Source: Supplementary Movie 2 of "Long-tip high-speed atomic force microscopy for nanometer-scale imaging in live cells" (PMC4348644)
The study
The authors attach a very long (~3 µm), thin carbon tip to a soft cantilever so that high-speed atomic force microscopy (AFM) can scan the surface of live mammalian cells, and they film cultured cells and neurons under different drugs and ligands.

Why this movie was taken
It is the washout part of a drug test on one living COS-7 cell. The same area was filmed before and during cytochalasin D (20 ng/mL), an inhibitor of actin polymerization (Supplementary Movie 1); this movie follows ~30 min of washing with imaging solution. It is a single panel of the cell's leading edge. The image is AFM surface topography in false colour, not fluorescence; brighter presumably means higher (no height scale is shown). The cell was transfected with mEGFP only to find it by fluorescence, and that signal is not shown here. Scanned area ~10 × 10 µm, 10 s per frame, printed clock 0 to 540 s, 32–34 °C. Scale bar 2 µm.

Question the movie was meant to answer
How does the leading edge and nearby cell surface behave once the actin inhibitor has been washed out?

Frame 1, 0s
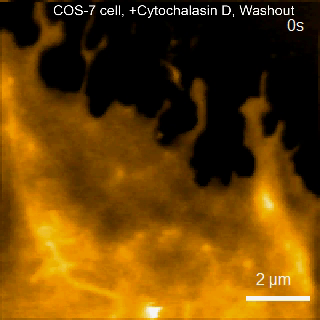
The edge of a living COS-7 cell is normally pushed outward by a thin lamellipodium, where Arp2/3-branched actin filaments polymerise at their barbed ends against the membrane, while formin- or Ena/VASP-driven bundles can form filopodia. Myosin II and filament disassembly draw the network back inward, so the edge advances only where assembly outpaces retreat. Cytochalasin D binds barbed ends and blocks subunit addition; its block is generally reversible, so washing tests whether this cell can restart assembly and rebuild its edge.

At the start of this record the cell still looks like one whose protrusion has failed. Its margin is scalloped into concave bays between narrow, branched or knob-ended processes, where an active lamellipodium would make a broad, smoother front. Those processes are probably retraction fibres or adhesion-anchored remnants left as the sheet withdrew, although topography alone cannot exclude filopodia. Behind the bays the cell remains a continuous low sheet, rising toward the cell body and flanked by two tall ridges that run in from the edge. These ridges may contain surviving actin bundles or folded, contracted cortex. One frame cannot show whether the edge is retreating, stalled or already recovering; membrane refilling the bays would be the clearest sign of renewed polymerisation.

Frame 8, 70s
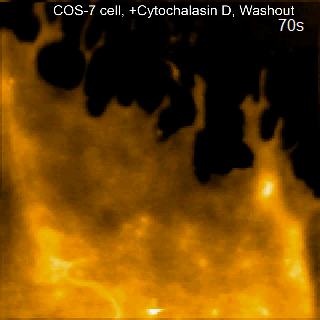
The cell is beginning to rebuild its edge, but only locally. In the bay beside the tall ridge on the side away from the deeper sheet, the membrane first fills the middle notch and then, by 70 s, the corner nearest the ridge, leaving a smoother front a few tenths of a micrometre ahead. One narrow notch stays open. A web also spreads at the base of the neighbouring knob-ended process, while its tip and those of the other processes barely extend. That favours sheet-like growth between anchored processes, probably Arp2/3-driven assembly on freed barbed ends, over filopodial elongation; passive membrane relaxation remains possible. Elsewhere the margin holds still or slips back: the cleft between two processes on the tall ridge deepens by about 0.1–0.2 µm, so retraction still competes with assembly.

Farther back, the cell remodels faster: a row of low bumps around a shallow depression breaks up by 40 s, probably through cortical turnover or vesicles moving beneath the membrane. The bumps do not move together, so they give no clear evidence of restored retrograde flow.

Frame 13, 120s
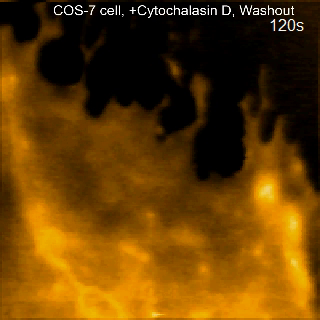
The cell gains edge on both flanks of the branched process at the tall ridge while that process itself splits. In the bay, growth has turned sideways: its ridge-side wall advances about 0.3 µm, mostly by 100 s and starting from the corner, while the middle of the floor slips back by 0.1–0.2 µm. A small raised flap appears at this wall at 90 s, enlarges by 110 s and is replaced by low sheet at 120 s. This resembles a brief ruffle, probably branched actin pushing up membrane that has not yet adhered, though its cut-off along a scan line could mean it moved during the scan or was lifted by the tip. On the outer flank, membrane spreads about 0.4 µm around a short side spike, and a bump appears there by 110 s.

Between the two tips of the process the web withdraws about half a micrometre, mostly from 80 to 110 s, turning a broad end into a fork. Its tips stay put, as anchored remnants would when the sheet between them lets go. Protrusion and retraction thus coexist within a few micrometres, with no net recovery yet clear. Deeper in, a curved cortical ridge straightens and low bumps regroup without shared direction, consistent with cortical remodelling rather than organised retrograde flow.

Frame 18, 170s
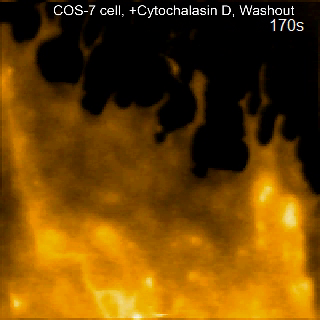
The cell now extends the floor of the ridge-side bay, while the last interval's growth on the bay's ridge-side wall and on the ridge's outer flank begins to reverse. The middle bump is absorbed into a straight front by 150 s, and that front gains about 0.2 µm by 170 s. A corner notch stays open. Leveling and advance together fit lamellipodium-like assembly, though tension pulling the membrane straight could contribute. On the outer flank, the small bump flattens into continuous sheet, but the margin there draws back by roughly 0.15 µm, so the new sheet seems weakly held. Most processes do not lengthen; their thinner look accompanies a darker substrate, so a shift in height display may explain it.

The abrupt change lies deeper. Between 140 and 150 s the nearly straight cord below the tall left-hand ridge is bent sideways by about half a micrometre into a step, which is still there at 170 s. This could be an actin bundle or microtubule under local force, or a membrane fold; tip force is not excluded. The neighbouring mound shifts nearly 1 µm sideways and edgeward and broadens, contrary to simple retrograde flow and perhaps reflecting cortical deformation or underlying vesicles. Inward of it, a compact raised spot emerges from about 150 s.

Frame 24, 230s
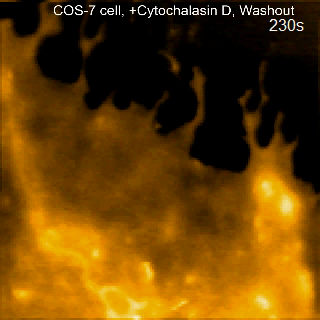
The cell closes the recesses in its bays but gives back its earlier gain on the tall ridge's outer flank. The corner notch in the ridge-side bay disappears by about 200 s and its site ends roughly 0.4 µm ahead, so the floor becomes an oblique front with a small raised lip by 230 s. The small notch on the other side of the knob-ended process then fills between about 210 and 230 s. Assembly thus probably now reaches both flanks of that process, though tension smoothing tight concave corners could help. The floor nearest the tall ridge does not advance. The outer flank retreats about 0.3 µm, which takes it back to about where it stood before its growth near 100 s, so that sheet did not adhere lastingly. Processes and ridge peaks shift together by about 0.1 µm, so similarly small gains elsewhere are not convincing.

Deeper in, the bent cord relaxes into a smoother diagonal by 210–220 s and starts to kink again by 230 s. The neighbouring mound sharpens at 190 s, then flattens into a broad plateau as the cord straightens, suggesting that a local, reversible cortical load linked them. The compact spot grows into a short raised rod whose front moves edgeward about 0.6 µm, near 10 nm/s. A separate low bump moves sideways, then lengthens edgeward, again without coherent retrograde flow.

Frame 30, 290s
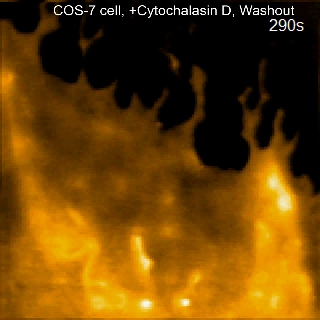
The cell now rebuilds its edge at a new site, so recovery is no longer confined to the region around the tall ridge. Beyond the thin branched process on the opposite side, a rounded notch fills by about half a micrometre, mostly by 250 s, while its neighbour stays open. Such selective filling suggests locally restored branched-actin assembly, though tension across the notch could help. In the ridge-side bay, the knob-ended process broadens at its base, but the floor barely advances.

Deeper in, the short raised rod lengthens edgeward by about 0.8 µm while its rear stays nearly in place. At about 14 nm/s, this could be a growing actin bundle, but a mitochondrion pushing up the membrane or a cortical fold fits equally well. The cord buckles further into a sharp bend by 260–290 s as the adjacent mound reshapes and forms an edgeward spur. This recurrence supports fluctuating local cortical load, with no coherent retrograde flow.

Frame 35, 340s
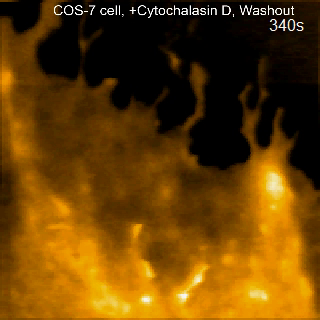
The cell's edge now gains and loses membrane within the same small region. The web at the base of the knob-ended process, which had been widening, withdraws about 0.2 µm on its ridge side, mostly by 320 s, leaving a jagged step. The bay's ridge-side corner fills slightly, and the ridge's outer flank evens into a smoother front, absorbing a small spike without a clear net advance. Nascent sheet therefore seems poorly anchored, with local assembly still competing against retraction. Beyond the thin branched process, the tooth that borders the still-open notch shortens by about 0.2–0.3 µm, while a raised flap appears on the notch's other side. The flap is perhaps a ruffle, though its straight cut-off leaves tip lifting possible.

Deeper in, the elongated rod bows and thins midway while its front creeps edgeward and its rear slips back. A neighbouring spot and faint strand join into a second rod by 310–320 s. Stretching and bending make simple growth of an actin bundle less likely; mitochondria pulled along microtubules would fit, but folds remain possible. The buckled cord again gives way to a diagonal band as its mound loses relief, extending the cycle of local loading and release.

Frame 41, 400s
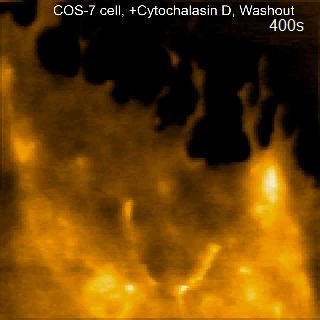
The cell's edge mostly pauses while structures beneath its membrane move outward. The ridge-side bay loses its jagged step and gets a flatter floor, but its roughly 0.1 µm advance is close to the shift shared by neighbouring landmarks. Beside the thin branched process, the raised flap subsides without extending the sheet, so it built no lasting protrusion, and the shortening tooth nearby almost disappears. The low sheet there also dims in the height display, so some of that loss may be visibility rather than retraction.

Deeper in, both rods extend edgeward by about 0.7–0.8 µm while their rears lag. The first draws out a thin tail and jumps farthest between 390 and 400 s; the second straightens as its beads smooth out. Mitochondria pulled along microtubules still fit, but the second rod could equally be a growing actin bundle. The short raised bar that had formed as the mound's spur seems to slide about 2 µm to the left-hand ridge between 340 and 360 s, then stops. Near 100 nm/s, that suggests organelle transport or a travelling fold rather than retrograde flow. The neighbouring mound gathers into a rounded dome at 390 s and shifts inward by 400 s, probably through local cortical deformation or crowding organelles.

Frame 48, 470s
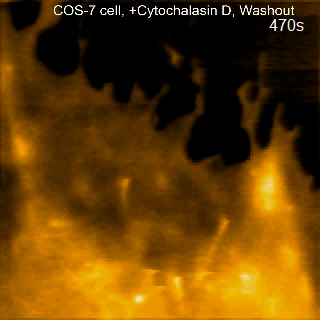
The cell now carries both buried rods bodily toward its edge, which argues against the second rod simply growing as an actin bundle. Their fronts advance about 0.7–0.8 µm, near 10 nm/s, but this time the rears follow: the first rod leaves its thin tail behind as the tail fades, and the second separates by 450 s from the bead at its rear, which stays behind as a short stub. Mitochondria drawn along microtubules, one perhaps dividing, would fit, though a treadmilling bundle or a moving fold remains possible.

At the margin beyond the thin branched process, a small bump sharpens from about 450 s into a tooth nearly 0.4 µm long, while the notches beside it hold or fill slightly. It stands where an earlier tooth shrank away by 400–430 s, so the cell reuses the site. That looks like local protrusion, possibly a nascent filopodium or sheet regrowing along an adhesive track, though lifted membrane is not excluded. The ridge-side bay's flat floor also peaks at its middle, so growth remains patchy rather than forming a continuous lamellipodium. The dome deeper in flattens again, another reversible deformation.

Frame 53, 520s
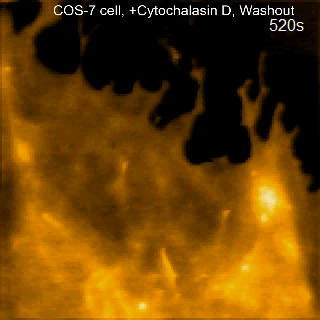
The cell resumes sheet growth beyond the thin branched process. The two notches flanking the tooth become about 0.25 µm shallower, mostly after 490 s, while the tooth's tip barely advances. Their floors rise without a matching shift in neighbouring landmarks, so this is probably renewed branched-actin assembly filling between the teeth, although membrane tension could help. It weakens the nascent-filopodium reading. The ridge-side bay's floor stays nearly stalled.

Deeper in, the stub left behind by the second rod is not inert: after 490 s it becomes a tapered rod whose front moves edgeward by about 0.8 µm in 30 s, near 25–30 nm/s. The second rod instead shortens from the rear and fades as its front creeps forward, and the first advances about 0.5 µm beside a new bump. A bar near the left-hand ridge also pivots. Such independent motions suit mitochondria or other organelles on microtubules better than coherent actin flow. Fading need not mean disassembly, since a structure sinking beneath the cortex would lose relief too.

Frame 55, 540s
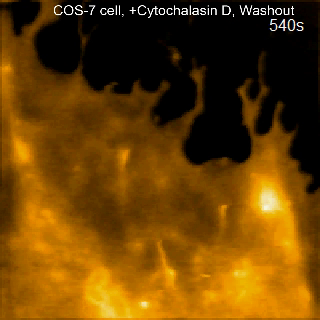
The cell ends this record with only patchy recovery of its edge. Membrane fills the cleft between two processes on the tall ridge by nearly 0.2 µm, mostly by 530 s, probably through local branched-actin assembly, though tension across a tight cleft could also pull it outward. Beyond the thin branched process, one tooth collapses to a thin sideways hook in the last frame, with no matching gain in the neighbouring notch, so it was probably poorly anchored; the hook lies along a scan line, so the tip may have bent it. The ridge-side bay's floor barely advances. Assembly has probably resumed, but no continuous lamellipodium has formed.

Deeper in, the first rod's front advances about 0.4 µm, near 20 nm/s; the rod nearest the tall ridge and the deep tapered rod gain only about 0.2 µm. The deep rod thins ahead of a bead at its nearly fixed rear. Their edgeward movement still favours organelles on microtubules over retrograde flow, but topography cannot identify them. The bar near the left-hand ridge breaks into a rounded bump, consistent with continuing cortical remodelling.

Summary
This cell edge advances when branched actin assembling against the membrane outpaces rearward retraction. Cytochalasin D blocks barbed-end growth, and washing should release that block. At 0 s the margin is scalloped between narrow processes, probably retraction fibres or anchored remnants. Membrane then fills small recesses rather than lengthening the processes: notches in the bay beside the tall ridge and on the knob-ended process close by 70–230 s, one beyond the thin branched process by 250–290 s, and others after 490 s. Gains are matched by losses. The web inside the branched process splits into a fork at 80–110 s, the ridge's outer flank spreads about 0.4 µm by 120 s and gives it all back by 230 s, and a tooth shrinks away by 430 s before regrowing. Detached material and process tips shift together by about 0.6 µm over the movie, so field drift accounts for the broad bays' apparent advance; with that shift removed, the cell covers no more area at 540 s than at 0 s. Deeper in, a cord and mound deform and relax repeatedly from 140 to 340 s. Raised rods appear from about 150–170 s and move edgeward. Coherent retrograde flow is never resolved.

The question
Partly answered. After washout the edge is active but patchy: it fills notches (0 versus 170 s; 170 versus 290 s; 470 versus 540 s), forms brief flaps and loses as much ground elsewhere, while the broad bays still separate the processes at 540 s. Supplementary Movie 1 gives a comparison in the same cell. Its untreated edge is broad and lively; in the drug the margin is nearly still except for a stretch between two processes that vanishes around 590–600 s, leaving a bay like those seen here. Margin turnover during washout, roughly 0.05–0.07 µm per minute, is nearer the untreated value (about 0.07) than the drug value (about 0.03), but without clear net outward growth. Bright mobile rods and cords also occur before the drug, are largely missing late in the drug, and return here. This is consistent with resumed actin assembly, but topography does not show actin, membrane tension could also fill notches, and changes in displayed height affect the thinnest edge. There is no unwashed control, and the 540 s clock does not establish when in the roughly 30 min wash each frame falls.

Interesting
Rods beneath the membrane move edgeward at roughly 10–30 nm/s, the first by about 2.5 µm between 290 and 540 s. I am confident of the motion, but not of their identity. Mitochondria on microtubules are plausible: in membrane nanotubes they average about 17.5 nm/s and slow with nocodazole [PMC5833423]. Their scarcity under cytochalasin instead hints that actin is needed to form, raise or move them; actin bundles, comet-like structures or folds remain possible. AFM combined with mitochondrial, microtubule and actin labels, then nocodazole, would separate these.

Small notches fill while anchored processes barely lengthen. Actin assembly may be favoured in concave corners, or tension may smooth them. I am moderately confident of the pattern, less of its cause, since two clefts deepened over the same period. Drift-corrected edge tracking with labelled Arp2/3 and actin, CK-666, and altered membrane tension would test this.

The cord bends by 150 s, relaxes by 210–220 s, bends again from 230 s to 290 s and yields by 340 s as the adjacent mound reshapes. This could reflect fluctuating myosin load, organelle crowding or tip force. Two cycles make any rhythm uncertain. Myosin imaging, blebbistatin and varied scanning force would help.

